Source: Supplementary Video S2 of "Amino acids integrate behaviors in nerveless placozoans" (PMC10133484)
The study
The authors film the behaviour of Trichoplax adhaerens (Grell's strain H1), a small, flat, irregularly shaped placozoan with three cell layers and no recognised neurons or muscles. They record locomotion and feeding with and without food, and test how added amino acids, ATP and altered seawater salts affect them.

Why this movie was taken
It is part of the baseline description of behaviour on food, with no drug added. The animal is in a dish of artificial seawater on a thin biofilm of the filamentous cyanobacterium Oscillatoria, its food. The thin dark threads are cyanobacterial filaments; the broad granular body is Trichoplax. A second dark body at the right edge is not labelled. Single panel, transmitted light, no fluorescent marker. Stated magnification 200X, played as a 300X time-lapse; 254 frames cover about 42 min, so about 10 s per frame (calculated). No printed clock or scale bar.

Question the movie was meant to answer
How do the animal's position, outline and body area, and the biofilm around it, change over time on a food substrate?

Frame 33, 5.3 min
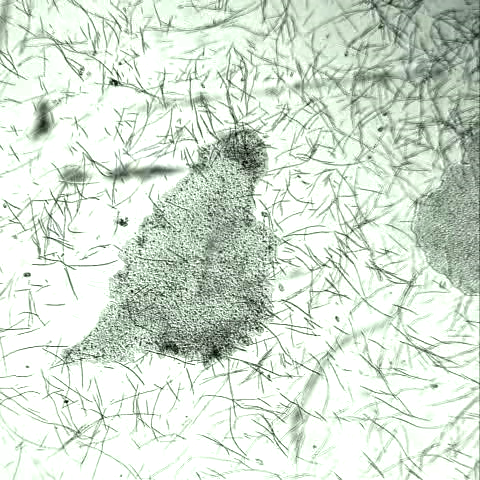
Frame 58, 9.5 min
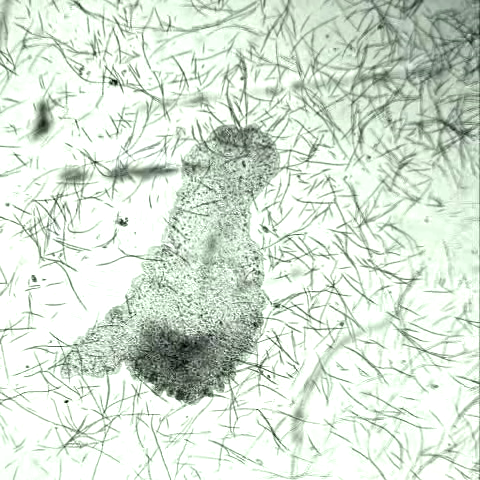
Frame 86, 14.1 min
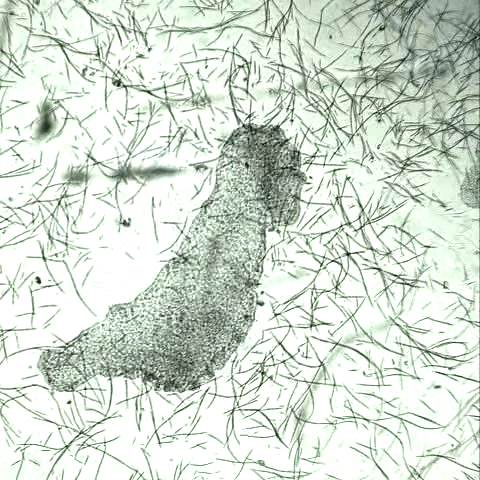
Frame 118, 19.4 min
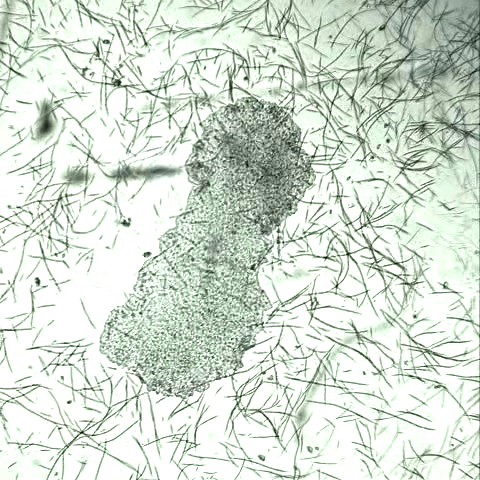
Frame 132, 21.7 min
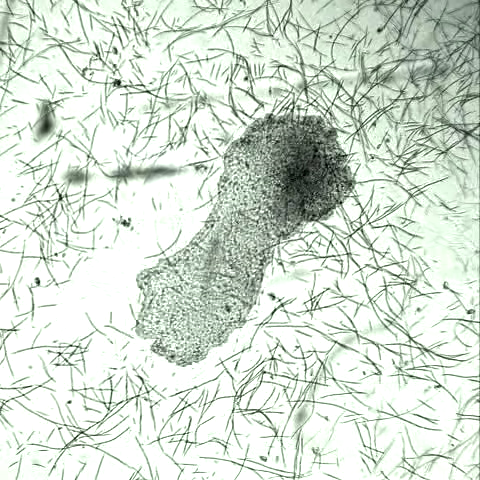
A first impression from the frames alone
Dense tissue hands over from one end to the other before the animal commits to a direction. At 1.2-2.3 min the dark tissue is only at the broad end. At 6.0-8.3 min both ends are dark. At 12-13 min the tip re-darkens while the broad end is relatively pale, and by 15.4 min the tip end is dominant. Coherent movement led by that end starts only near 20.9 min. A bias in contraction or thickness therefore shifts over about two cycles before the body moves that way. Inference: an animal with no fixed axis may choose a front by competition between contractile or thickened domains, so density could predict heading. Alternatively, the dark end may simply be the end on richer food, with density a consequence of feeding.

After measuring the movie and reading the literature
Feeding Trichoplax evens out dense tissue, then bunches again
In this one feeding Trichoplax, tissue bunched at one end thins out during each pause while the body edge stays still and bunches again when the animal contracts and crawls, but the dense end did not foretell the one real change of direction.

Trichoplax feeds by stopping, spreading, sealing its edge to the substrate and digesting what lies beneath. The first reader saw dark tissue pass from the broad end to the tip and proposed that this chooses the animal's front. What is untested comes first: nobody has measured cilia, contractility or true thickness here, and only one feeding animal is filmed closely enough. The redistribution is real; the proposed choice of front is not supported.

I compared the optical-density centroid with the outline centroid in 230 frames. The imbalance goes from 20 px toward the broad end at 2.5 min to slightly tipward at 7.5 min, returns to 19 px toward the broad end by 9-10 min, and reaches 30 px tipward at 18 min. So there is no steady handover. The animal also already moves toward the tip at 14-16 min, not first at 20.9 min, and the lasting imbalance begins with that bout.

Looking at every pause clarifies the process. In 5 of 5 pauses the outline stays largely fixed and the denser half thins; in 2 of 5 the halves become nearly equal. Central granules move in 43-68% of matches, rim granules in 4-13%. The evening-out is weak in the third pause and the imbalance does not shrink in the fourth. The return at 7.5-10 min happens during a contraction bout, when the outline is changing. Much of the early 'handover' is therefore a dense end thinning out during a feeding pause.

Does density foretell heading? In 4 of 5 transitions the early-pause imbalance lies within 17 degrees of the next displacement, but the failure is the only reversal. A small tipward bias does appear 1-1.5 min before it. Time-shifted nulls do not exclude chance (p = 0.11-0.30), and Video_7 shows no such prediction. Density matches the preceding displacement within about 30 degrees in 4 of 5 transitions, including the reversal. Five linked events cannot separate cause from result.

Food alone does not explain the swings: filaments are denser around the tip even while the broad end is dark.

The likely explanation is ordinary feeding. The paper gives six cycles for this video and describes churning with attached edges; Figure 1C shows a dark end evening out, without comment. Senatore 2017 is nearest: edges spread, interiors move slowly, gliding resumes sometimes sooner on one side. What is left as new is a density measurement in one animal. Several animals on uniform food, measured just before edge detachment, would test the rest.

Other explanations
1. Density predicts or selects heading (about 10%).
For: early-pause offset lies within 17 degrees of the next displacement in 4 of 5 transitions, and a small tipward bias (+2 to +6 px) precedes the reversal bout by 1-1.5 min.
Against: the failing transition is the only reversal (offset toward the broad end; the late-pause average is still 129 degrees off). The first approach to the tip reverted. Circular-shift p = 0.11-0.30; no clear lead in cross-correlation. Agreements come mainly from one persistent run; Video_7 disagrees.
2. Dark end = richer food (about 15% as the main cause; possible bias on final direction).
For: more filament around the tip (0.10-0.18 vs 0.04-0.11 OD), where the animal goes.
Against: that gradient exists at frame 15, when the broad end is dense, and does not explain the return at 9 min.
3. Competing contractile domains during pauses (about 10%).
Against: upper-half mean OD and area correlate +0.69, not negatively, and 5 of 5 dense halves thin at near-fixed outline. Contraction very probably contributes during bouts; not measured.
4. Optical artefact (under 5%).
Against: tip-fifth OD ranges 0.26-0.87 against 0.1-0.18 for filaments, and granules move.
Rivals may overlap.

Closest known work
Nearest: PMC5612019 (Senatore 2017, passages opened): in pauses edges spread, the interior makes slow elliptical movements, gliding resumes 'sometimes sooner on one side'; smaller, faster churning occurs in feeding. Same: still edges, moving interior before restart. Differs: no density measurement in the passages.
PMC4558020 (Smith 2015, passages opened): rim stationary, centre churns under 200 um. Differs: no end-to-end evening-out or heading test in the passages.
PMC10089153 (passages opened): optical flow, collective order and size; not feeding. PMC10498350 (passages opened): thermotaxis of an apolar animal; not density. PMC6737977 and PMC5771587 seen only as abstracts. Smith 2019 on movement toward food and the ultrafast-contraction paper did not come up: untested leads.
Left as new: only the density measurement, evening-out in pauses and re-bunching in bouts, in one animal.

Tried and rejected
My own first reading, a back-and-forth slosh inside a fixed outline, was dropped: the return at 7.5-10 min spans a contraction bout (outline overlap 0.67), and strong tissue transfer occurs in P1 and P2 but not in all pauses. An earlier 4-of-6 prediction count split one pause in two; by transition it is 4 of 5. Cross-correlation at -60 to +60 frames: broad, no readable lead. Mean cosine over the next 10, 20, 40 frames 0.09, 0.28, 0.63; circular-shift p = 0.30, 0.20, 0.17. Plateau tracking, frames 106-114: no net flow (-0.1 px/frame). Tracking in frames 48-54 and 90-100 had only 0.51 and 0.42 valid matches, not relied on. First Video_7 masks caught text; redone. Texture segmentation failed. No physical scale recovered.

